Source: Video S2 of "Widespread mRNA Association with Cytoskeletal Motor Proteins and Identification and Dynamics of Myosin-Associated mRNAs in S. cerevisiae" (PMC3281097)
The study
The authors look for mRNAs that associate with the cytoskeletal motor proteins of budding yeast, then film some of these mRNAs in live cells to study where they are and how they move.

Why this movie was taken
To follow one mRNA particle over time by ordinary 2D widefield fluorescence. LAS17, which encodes the yeast homolog of WASP, an actin regulator, carries 12 MS2 RNA hairpins at its own genomic locus. A coat protein fused to three GFPs binds the hairpins, so tagged mRNA appears as a bright spot. Unbound coat protein gives a cytoplasmic background; it is excluded from the vacuole and slightly enriched in the nucleus. The paper calls this an M phase cell; no drug treatment is mentioned. Single greyscale panel, no second marker visible. The printed clock is in seconds, 0 to 134, over 121 frames (about 1.1 s apart). The paper notes photobleaching. Scale bar 2 µm per the video legend (the related figure legend says 5 µm for its own bar).

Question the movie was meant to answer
Where is the mRNA particle in the cell, and how does it move over time?

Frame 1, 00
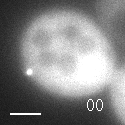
This budding yeast cell carries LAS17 mRNA, which encodes the yeast WASP homolog. From other work, that protein activates Arp2/3 to build branched actin at cortical endocytic patches. The transcript is made in the nucleus, exported, and can then diffuse, be tethered, or be carried. In yeast, the myosin Myo4 hauls messages such as ASH1 along actin cables into the bud. The movie asks which kind of motion this message shows, using coat protein–GFP bound to its MS2 hairpins.

One compact particle now sits at the cell periphery, almost 4 µm from the centre of the probable nucleus, so this RNA has already been exported. Its size is close to the optical limit, so it could hold one transcript or several. Free coat protein fills the cytoplasm, is excluded from several dim patches that are probably vacuole lobes, and saturates the display over the nucleus, which would hide any transcription spot there.

The nucleus lies toward an adjoining cell, possibly the mitotic partner across the bud neck, though no neck is resolved. The particle is at the opposite end. A single frame cannot distinguish cortical anchoring from a chance visit, and a 2D view does not show its depth.

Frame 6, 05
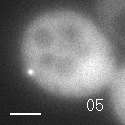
The LAS17 mRNA particle stays at the cell edge and behaves as if held there. Over about five seconds and six frames it shifts less than 0.1 µm, slightly inward, without leaving its patch of periphery. Other yeast mRNA particles diffuse at about 0.04–0.05 µm²/s [PMC4811765], which would typically spread this one over about a micrometre in this time, and ASH1 particles driven by a myosin move at 0.2–0.44 µm/s [PMC7650813]. Neither fits, so the particle is probably tethered or caged, perhaps by cortical actin, cortical ER or local crowding; nothing here identifies the anchor. Motion in depth would be mostly missed, but the spot remains compact.

The nucleus, cytoplasm and adjoining cell all dim together, which points to bleaching of GFP rather than export of coat protein or RNA decay. With the nucleus now below saturation, no discrete transcription spot stands out, although a weak one could still be lost in the free coat protein.

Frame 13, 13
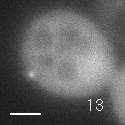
The LAS17 mRNA particle remains confined at the cell edge, but it is not fixed to a point. After barely moving at first, it slips about 0.2 µm along the periphery, mostly between clock 07 and 11, then nearly stops. That is roughly 0.05 µm/s at most, slower than typical myosin runs. Over these eight seconds the net displacement would correspond to about 0.001 µm²/s, far below free diffusion. A tether with some slack or an anchor that itself drifts would fit, and so would a small cage. Nearby vacuole lobes shift by a similar amount and one becomes clearer beside the nucleus, so slight cell movement or refocusing may contribute.

The particle also becomes fainter and softer, flickering as it does. Bleaching explains the cell-wide dimming, while the softening suggests a small move in depth. Loss of coat protein or RNA cannot be excluded, but neither is shown.

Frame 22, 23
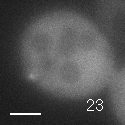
The LAS17 mRNA particle stays confined, and the earlier slip along the periphery does not turn into a sustained run. It holds its place to within about 0.05 µm until clock 20, then shifts slightly, for a net move of only about 0.1 µm in ten seconds. Free diffusion at the 0.04–0.05 µm²/s measured for other yeast mRNAs would typically carry it about 1.3 µm, and continuing at 0.05 µm/s would take it half a micrometre, so slow directed transport now looks unlikely.

Several vacuole lobes shift 0.2 to 0.3 µm in differing directions, which suggests internal rearrangement or refocusing more than whole-cell drift. The particle does not follow them, favouring a hold at the cell edge. The duration does not name the anchor. In other work the endocytic coat proteins Sla1 and Pan1 stay at a patch for about 24 and 29 s [PMC5559269], so an endocytic site could still hold the message this long, while cortical ER is itself a constantly rearranging network [PMC3322162].

The particle fades somewhat faster than the cytoplasm and broadens slightly, so a small move in depth probably adds to bleaching; its flicker gives no clear sign of RNA loss.

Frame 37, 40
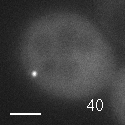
The LAS17 mRNA particle appears more mobile than I had judged. It fades at the cell edge by clock 28 and cannot be picked out at 29. A faint blur nearly a micrometre wide then lies about 0.6 µm away, both along the periphery and slightly deeper in the cell, at 30 to 34. By 37 a compact spot returns, and at 40 it stands only about 0.2 µm from where it was at clock 23. If this is all one particle, it probably left the focal plane, wandered and came back, so the earlier near-immobility held only in projection and a fixed anchor is less likely. Slow motion within a peripheral zone, or brief holds and releases, fits better; no steady myosin-like run is visible.

Bleaching cannot explain the recovery, because the cytoplasm keeps dimming while the spot becomes very bright. The vacuole lobes keep the same contrast whether the particle is lost, blurred or sharp, so the particle itself probably moved through the focal plane; a drift of the whole focus is less likely. Arrival of a second particle, or merging of RNAs, remains possible.

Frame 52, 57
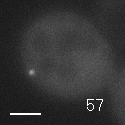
The LAS17 mRNA particle explores a small zone at the cell periphery, moving out and back without making a run. Between clock 40 and 43 it shifts about 0.3 µm outward, jumps 0.4 µm, mostly inward, by 45, lingers there until 50, and returns to the edge by 51. It then reverses along the edge in steps of about 0.3 to 0.4 µm until 57. It ends only 0.2 µm from its start. Its frame-to-frame steps amount to a local mobility of roughly 0.01 µm²/s, more than ten times that of the first 23 s but several times below that of other yeast mRNA particles, so a tight fixed tether fits poorly. Intermittent holding or caging is more likely; a brief motor step could match single shifts, but the reversals argue against sustained transport.

The particle blurs and fades at 46 and 54, then sharpens, while the vacuole lobes keep their contrast, suggesting movement in depth. Because the cortex curves, sliding along it could mimic the inward excursion. The cytoplasm's steady dimming is consistent with bleaching; RNA loss is not shown.

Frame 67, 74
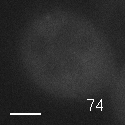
The LAS17 mRNA particle appears to break out of its confined zone and travel along the far side of the cell. It wanders about 0.2 µm until clock 60, sharpens to its clearest at 61, follows the periphery by about 0.6 µm by 63 and another 1.1 µm by 65. It can still be followed, blurred, to 67. After that it is barely visible at 68, lost at 69, and reappears as a faint, out-of-focus patch near the cortex from about 70 to 74. If these are one particle, it covers roughly 3.5 µm by 72, about 0.3 µm/s on average.

The confinement was therefore temporary. The steady direction suits myosin transport along an actin cable, and the average lies within the 0.2–0.44 µm/s reported for ASH1 particles [PMC7650813]. The pace is uneven, though: steps of 0.2–0.4 µm per second are broken by one of 0.9 µm between 64 and 65, faster than that range. Free diffusion at 0.04–0.05 µm²/s would rarely carry a particle this far in 12 s, so ordinary diffusion alone fits poorly, but release into a more mobile state, or a swap between two particles while the spot is faint, could mimic a run. The route is not toward the adjoining cell where I guessed the neck lies.

The particle fades far more than the cytoplasm, so bleaching alone is insufficient; movement in depth and motion blur probably contribute.

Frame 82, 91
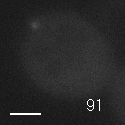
The LAS17 mRNA particle does not continue its apparent run; it jitters back and forth rapidly on the side of the cell away from the adjoining cell. Taking the spots as one particle, it moves about 1.1 µm inward by clock 78, then about 0.6 µm sideways by 79. At 83 to 87 it lies 0.75 to 1 µm inside the cell outline, and it jumps about 0.6 µm back out to near the cell edge between 90 and 91. The net move is only about 1 µm in 17 s, but this hides the mobility: successive positions around 76 to 79, though blurred, differ by roughly 0.6 µm per second. That corresponds to about 0.05 to 0.1 µm²/s, at or above the 0.04–0.05 µm²/s reported for other yeast mRNA particles. The message therefore behaves as if largely free for a time, and the repeated reversals argue against sustained myosin transport. A motor with frequent pauses and reversals is still possible.

The particle is a broad haze at 76, lost at 81 and again at 88, but compact at 84 and clear at 91 while the cytoplasm dims. Bleaching cannot produce that recovery, so movement through focus is likely, and its inward excursion could be a path over the curved cortex. A second particle remains possible.

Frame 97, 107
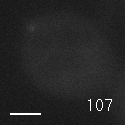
The LAS17 mRNA particle settles into a second spell of confinement, now along the edge of the cell facing away from the adjoining cell. It moves about 0.55 µm along the periphery by clock 94 and 0.9 µm by 95, becomes a faint smear at 96 and sharpens at 97 almost 0.9 µm inside the cell outline. It then returns toward the edge by 101. From 101 to 107 it stays within about 0.1 µm. Its net move in 16 s is about 0.25 µm, whereas free diffusion at 0.04–0.05 µm²/s would typically carry it about 1.7 µm.

The steps of about 0.4 µm per second at 94 and 95 are fast enough for a motor, but the reversal and the stop that follows argue against sustained transport. Alternating holds and releases fit better, perhaps through weak binding to cortical ER or actin, or caging by crowded cytoplasm; the anchor remains unknown. Confinement therefore recurs after the long excursion, though one particle throughout is still assumed.

The particle's recovery at 97 implies movement through focus, while its dimming afterwards far exceeds that of the cytoplasm, so it probably settles slightly out of focus, which makes apparent pauses harder to judge.

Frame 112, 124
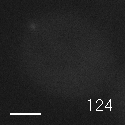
The LAS17 mRNA particle stays held at the cell edge facing away from the adjoining cell until about clock 120, then begins to loosen. It has kept its place since 101, about 19 s, so the hold is comparable with the first one. From 107 to 120 it remains within roughly 0.1 µm and ends only 0.05 µm from where it began, whereas free diffusion at 0.04–0.05 µm²/s would typically carry it about 1.5 µm. Excursions shorter than a second could be missed.

Such stillness after micrometre-scale movement suggests switching between mobile and bound or caged states. The length of the hold does not identify the anchor: endocytic coat proteins stay at a patch for about 24–29 s [PMC5559269], so an endocytic site, cortical ER, a stalled motor complex or a crowding cage could all fit, and no marker tests them.

The particle sharpens at 121 and 122 as it moves about 0.25 µm along the edge, then slips most of the way back by 124 while softening. This is the first shift larger than the jitter of the hold, and the sharpening suggests it also moves in depth. The cytoplasm's continued dimming fits bleaching, and the surviving spot gives no sign of RNA decay.

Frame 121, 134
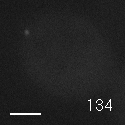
The LAS17 mRNA particle leaves the site where it was held for about 19 s and becomes mobile again. It shifts about 0.2 µm along the edge by clock 125, then 0.45 µm, mostly inward, by 128. It cannot be picked out at 130 and 131, reappears 0.2 µm from its last clear place at 132, and is at the cell edge 0.9 µm away at 133, where it stays at 134. That step, in about one second, is large for free diffusion at 0.04–0.05 µm²/s and would need a more mobile particle, a lucky step or a short motor step. The reversals, with a net move of only about 0.6 µm, argue against sustained myosin transport.

The hold was therefore reversible, which supports switching between bound or caged and mobile states; the anchor remains unidentified. Across the movie, the message mostly explores the cell periphery without evident delivery toward the adjoining cell.

The spot's compact return while the cytoplasm stays dim rules out bleaching as the sole cause of its disappearance. Movement in depth is likelier, assuming it is the same particle.

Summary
LAS17 mRNA is transcribed in the nucleus, exported, and translated into yeast WASP, which in other work activates Arp2/3 at cortical endocytic sites. Coat protein–GFP on its hairpins shows one cytoplasmic particle, followed here as the same one although it is sometimes lost. It starts at the cell periphery, about 4 µm from the probable nucleus, and stays within a few tenths of a micrometre until about 27 s. After fading from view it explores the same zone until 60 s, with reversals. Between 60 and 72 s it apparently travels about 3.5 µm around the cell, then jitters back and forth in steps of up to about 0.7 µm, some of them over a micrometre inside the cell outline. A second hold lasts from about 101 to 120 s, after which it moves again and is back at the edge at 133–134 s. The pattern suggests switching between bound or caged and mobile states. The cytoplasm dims throughout, consistent with bleaching, while the particle's recoveries point to movement through focus.

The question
The movie answers this partly. The particle is cytoplasmic and mostly near the cell edge, on the side away from the adjoining cell: about three quarters of its clear positions lie within 0.5 µm of the outline, with excursions deeper at 76–78, 83–87, 97 and 132. It alternates long holds (00–27, 101–120; apparent mobility below 0.001 µm²/s) with local wandering (40–57, about 0.01 µm²/s), rapid jitter (74–91, about 0.05 µm²/s or more) and one persistent excursion (60–72). It shows no evident delivery toward the adjoining cell, although the neck is not resolved. The mechanism stays open. The excursion averages 0.3 µm/s, within the 0.2–0.44 µm/s reported for ASH1 particles [PMC7650813], and goes further than diffusion at 0.04–0.05 µm²/s [PMC4811765] usually would, but its pace is uneven and the particle is nearly invisible for part of it. Depth is unseen, so "peripheral" holds only in projection. The losses of the spot (29, 69, 81, 88, 130–131) leave its identity uncertain, and distances depend on the 2 µm bar.

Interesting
1. The particle pauses for about 20 s or more and then leaves. Reversible binding or a crowding cage could explain this. The duration does not separate an endocytic site, where coat proteins last about 24–29 s [PMC5559269], from cortical ER, which keeps rearranging and does not overlap with those sites [PMC3322162]. In the paper's other LAS17 movie a particle creeps within about half a micrometre near one end of its cell for 300 s, so long holds are not peculiar to this cell. I am fairly sure of the pauses in projection, unsure of the anchor. Test: fast 3D tracking with ER and endocytic markers, then latrunculin or ER-tether mutants.

2. The 60–72 s excursion skirts the side of the cell away from the adjoining cell. It could be a myosin run that is not bud-directed, or diffusion after release. Confidence is low, because the spot is barely visible at 68 s and lost at 69 s. Test: many tracks in wild-type, *myo4Δ* and conditional *myo2* cells, with actin cables labelled.

3. The particle stays mostly in the outer cytoplasm while vacuole lobes occupy much of the interior. The vacuole may simply restrict the message to a peripheral shell, without cortical binding; the inward excursions at 76–87 could then pass above or below the lobes. This is a guess. Test: compare positions with a control mRNA and simulated diffusion, using a vacuole marker and mutants with altered vacuole size. Two-colour FISH should also confirm that the spot is full-length mRNA, because stem-loop tags can leave hairpin fragments behind in yeast, as noted for starved cells [PMC9996311].

